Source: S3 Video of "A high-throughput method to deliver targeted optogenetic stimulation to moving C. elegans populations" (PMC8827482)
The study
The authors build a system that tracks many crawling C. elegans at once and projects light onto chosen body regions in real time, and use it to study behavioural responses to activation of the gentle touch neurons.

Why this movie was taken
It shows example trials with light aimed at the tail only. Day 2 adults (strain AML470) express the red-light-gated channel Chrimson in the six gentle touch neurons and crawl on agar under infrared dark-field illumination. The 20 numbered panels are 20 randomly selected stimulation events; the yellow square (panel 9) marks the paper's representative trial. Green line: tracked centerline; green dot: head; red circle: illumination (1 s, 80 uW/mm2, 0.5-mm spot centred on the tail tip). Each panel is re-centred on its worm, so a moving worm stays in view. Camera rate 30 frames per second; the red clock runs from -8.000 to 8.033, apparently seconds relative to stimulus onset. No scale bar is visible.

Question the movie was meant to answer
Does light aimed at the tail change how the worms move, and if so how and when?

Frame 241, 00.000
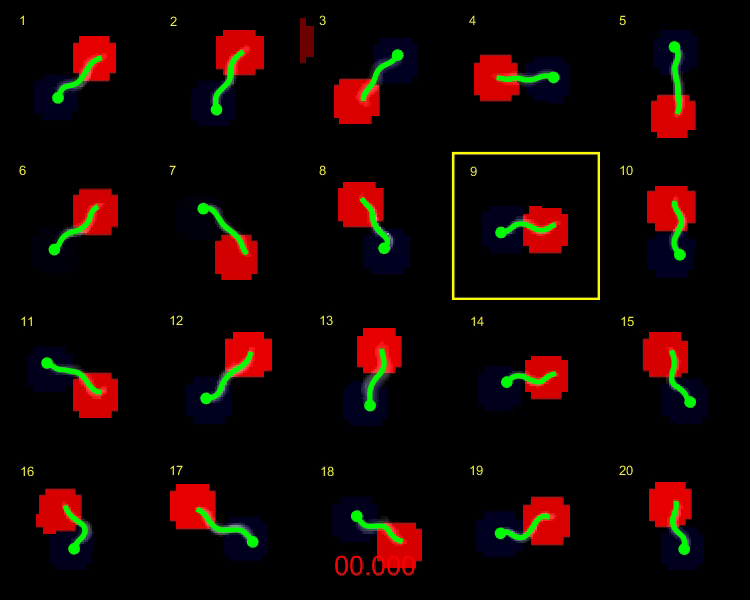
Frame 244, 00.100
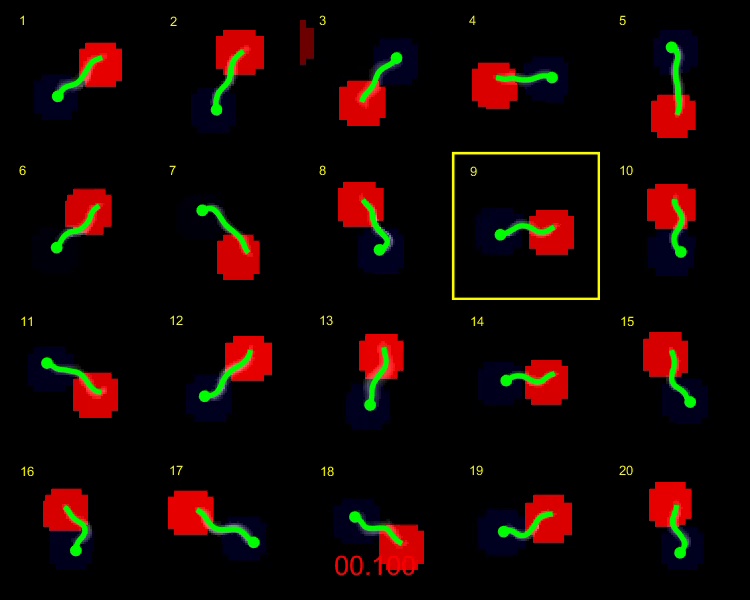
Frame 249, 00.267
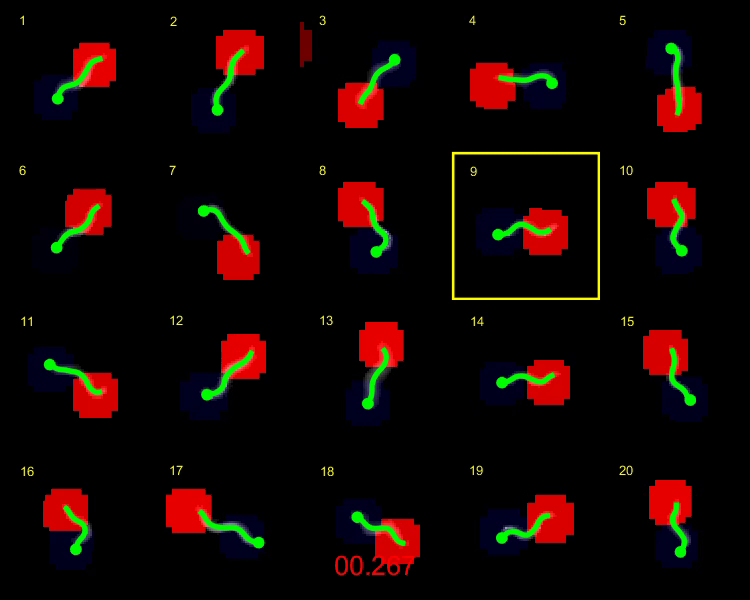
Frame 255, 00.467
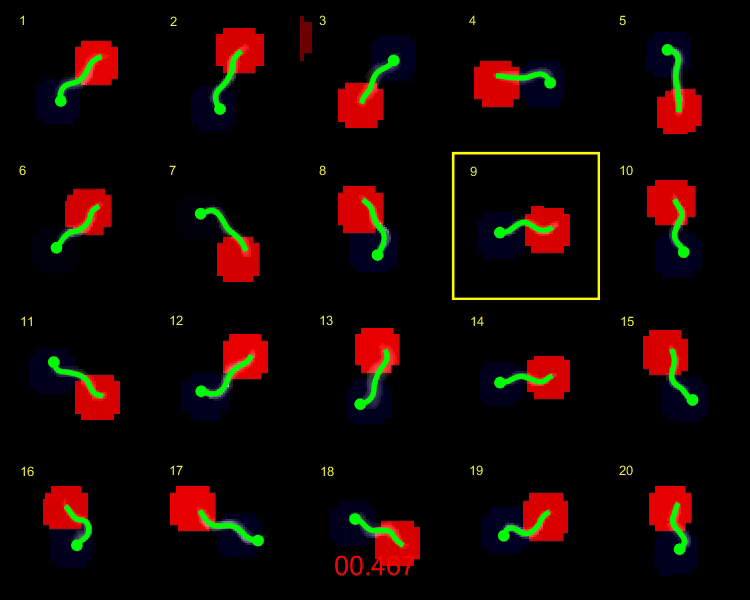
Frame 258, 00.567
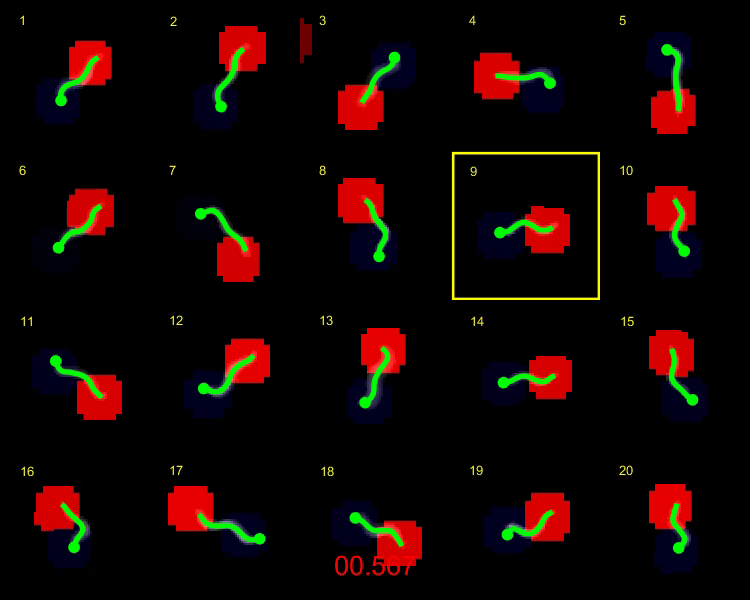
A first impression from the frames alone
Tail light may restart or raise weak forward rhythms but not quicken fast ones. Frames and earlier wave measurements: worm 11, stalled for about 2 s, restarts during the pulse; worm 6 begins advancing as the light ends; worm 5 reaches about three times its earlier wave speed. Worm 12 keeps its pace and worm 13 slows. Known: PLM excites the forward-promoting interneurons. Inference: PLM drive may set a floor on forward drive, with little effect near the ceiling. Regression to the mean is the main rival, since slow worms tend to speed up by chance, although fewer slow worms did so in the zero-light trials (none of seven, against five of six here).

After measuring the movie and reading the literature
Tail light lifts slow worms; fast worms vary
After light on the tail, six of seven slow or stalled worms sped up, against one of seven slow worms given no light, while fast worms gave mixed results; whether the gain truly depends on prior speed is likely but not proven by 20 trials.

Touching a worm's tail makes it crawl forward, and red light on the tail does the same here. Does the push matter mostly to worms that are barely moving?

First, what is missing. There is no second tail-only movie, no no-retinal data sorted by prior speed and no true displacement, so the idea is tested on the same 20 trials that suggested it.

The described events are real. I followed each worm's body wave, the travelling bend that drives crawling. Worm 11, stalled since about -1.7 s, restarts 0.3-0.4 s into the light. Worm 6 moves off near the end of the pulse. Worm 5 goes from 0.15 to 0.49 body lengths per second. Fast worm 12 holds its pace and fast worm 13 slows. Six of seven slow worms gained, against one of seven without light; among fast worms three of ten gained and the mean did not change.

Chance recovery is a serious rival. The zero-light movie is a flawed control, because its slow worms were chronically slow while some tail-trial worms were only pausing. Unlit windows from four movies, matched for baseline, rise by about 0.02, or up to 0.04 when the worm was only briefly slow, against 0.095 with light. Only four of seven slow worms make their largest step inside the light window. Chance explains part, probably not all.

'Does not quicken fast ones' is not upheld. Against each worm's own predicted speed, seven of seven slow worms gained, but so did five of ten fast worms. The fast average is held down by worm 13, and its range (-0.06 to +0.045) allows a modest gain. Slow worms do not arrive at one speed, as a floor would require, and mid-speed worm 5 outran every fast worm, so the gait was not at its limit.

The paper has much of this. Figure 2b is a slow-to-sprint trace that matches worm 5, Figure 2f plots these trials, and Figure 2n shows pause/slow and forward shrinking as sprints grow. Without retinal, tail light does not change state fractions (S4 Fig). Left as new is relating each worm's gain to its prior speed. The nearest idea elsewhere is PMC6435754, which suggests that worms already moving forward need change little. S1 Fig was not opened.

By-product: the yellow square (panel 9) does not match the representative trace (r=0.05); panel 5 does (r=0.94).

Judgement: observation confirmed; larger average gain in slow worms somewhat more likely than not (about 55%); floor, ceiling and neural cause untested. The authors' 1,671 tail trials would decide it.

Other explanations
1. Roughly equal added drive in every worm, with chance slowing in a few fast ones (worm 13 above all). For: 5 of 10 fast worms exceed prediction, fast mean excess +0.025 at 0.3-1.3 s, mid group gains as much as slow. Against: slow-minus-fast difference, tail minus S2, 0.123 (bootstrap 0.051-0.207), but S2 is an imperfect control. About 30%.
2. Regression to the mean or spontaneous pause ending. For: worms 11 and 15 had been crawling before; worms 3 and 4 were already speeding up before light; 37-39% of slow sham windows rise by >0.03, and transiently slow ones rise +0.028 to +0.041, 46-59% of them; the largest upward step lies inside 0-1.2 s in only 4 of 7 slow tail worms; S2's slow worms are chronically slow, one immobile (r=0.94 between -6..-4 and -2..0 s, against 0.50 in the tail movie). Against: sham gain is a fifth to under a half of that seen. Explains part; about 20% that it explains all.
3. Batch difference between movies. S2 worms are longer (mostly 57-77 px, tail movie 49-64) and steadier. Against: pooled unlit windows that include the other movies agree. About 10%.
4. Light or heat without channel activation. Tail-only light without retinal does not change state fractions (S4 Fig, n=464), though not sorted by baseline. Under 5%.
5. Tracking artefact of the red overlay. Gains outlast the overlay and S2 slopes stay near 1 with the same code. Under 5%.
(Rivals overlap and can act together.)

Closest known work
Nearest: PMC8827482 (source; opened): same trials; more sprints, fewer pause/slow and forward. Left as new: relating each worm's gain to its own prior speed.
PMC6435754 (opened at passages): posterior touch-neuron light gives near-flat acceleration filters, explained because worms 'are generally moving forward and do not require a change in behavior'. Closest in idea; not a per-worm speed test.
PMC8448529 (opened at passages): 1-s Chrimson activation of PLM raises forward speed; subtracts each worm's pre-stimulus speed; no baseline-dependence seen in the passages read.
PMC6162336 (opened at passages): taps raise forward speed for up to 120 s; longer arousal.
PMC10617738 (opened at passages): state-dependent gating of touch-evoked reversals; different response.
PMC4495980 (abstract only): touch neurons including PLM accelerate locomotion and arouse quiescent worms.
Eight searches showed no paper plotting PLM-evoked speed gain against prior speed.

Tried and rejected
Hard ceiling of the gait: rejected by worm 5. Common floor speed: not seen, slow finals 0.10-0.25. 'Fast worms do not quicken': not upheld, 5 of 10 above prediction by >0.03. One worm driving the slope: leave-one-out 0.29-0.48 tail, 0.92-1.08 S2 at 0.3-1.3 s. 6-s baseline: same pattern (change slope -0.68 vs 0.02). Restarts clustered in the light: weak; largest upward step at 0-1.2 s in 9 of 20 tail trials against 6 of 20 in S2, and 4 of 7 against 1 of 7 slow worms. Lasting gain: not universal; slow worm 16 is back below baseline at 1-3 s (0.097 to 0.079) and later reverses. S1 not used: small worms, mixed intensities, no labelled tail-only set.

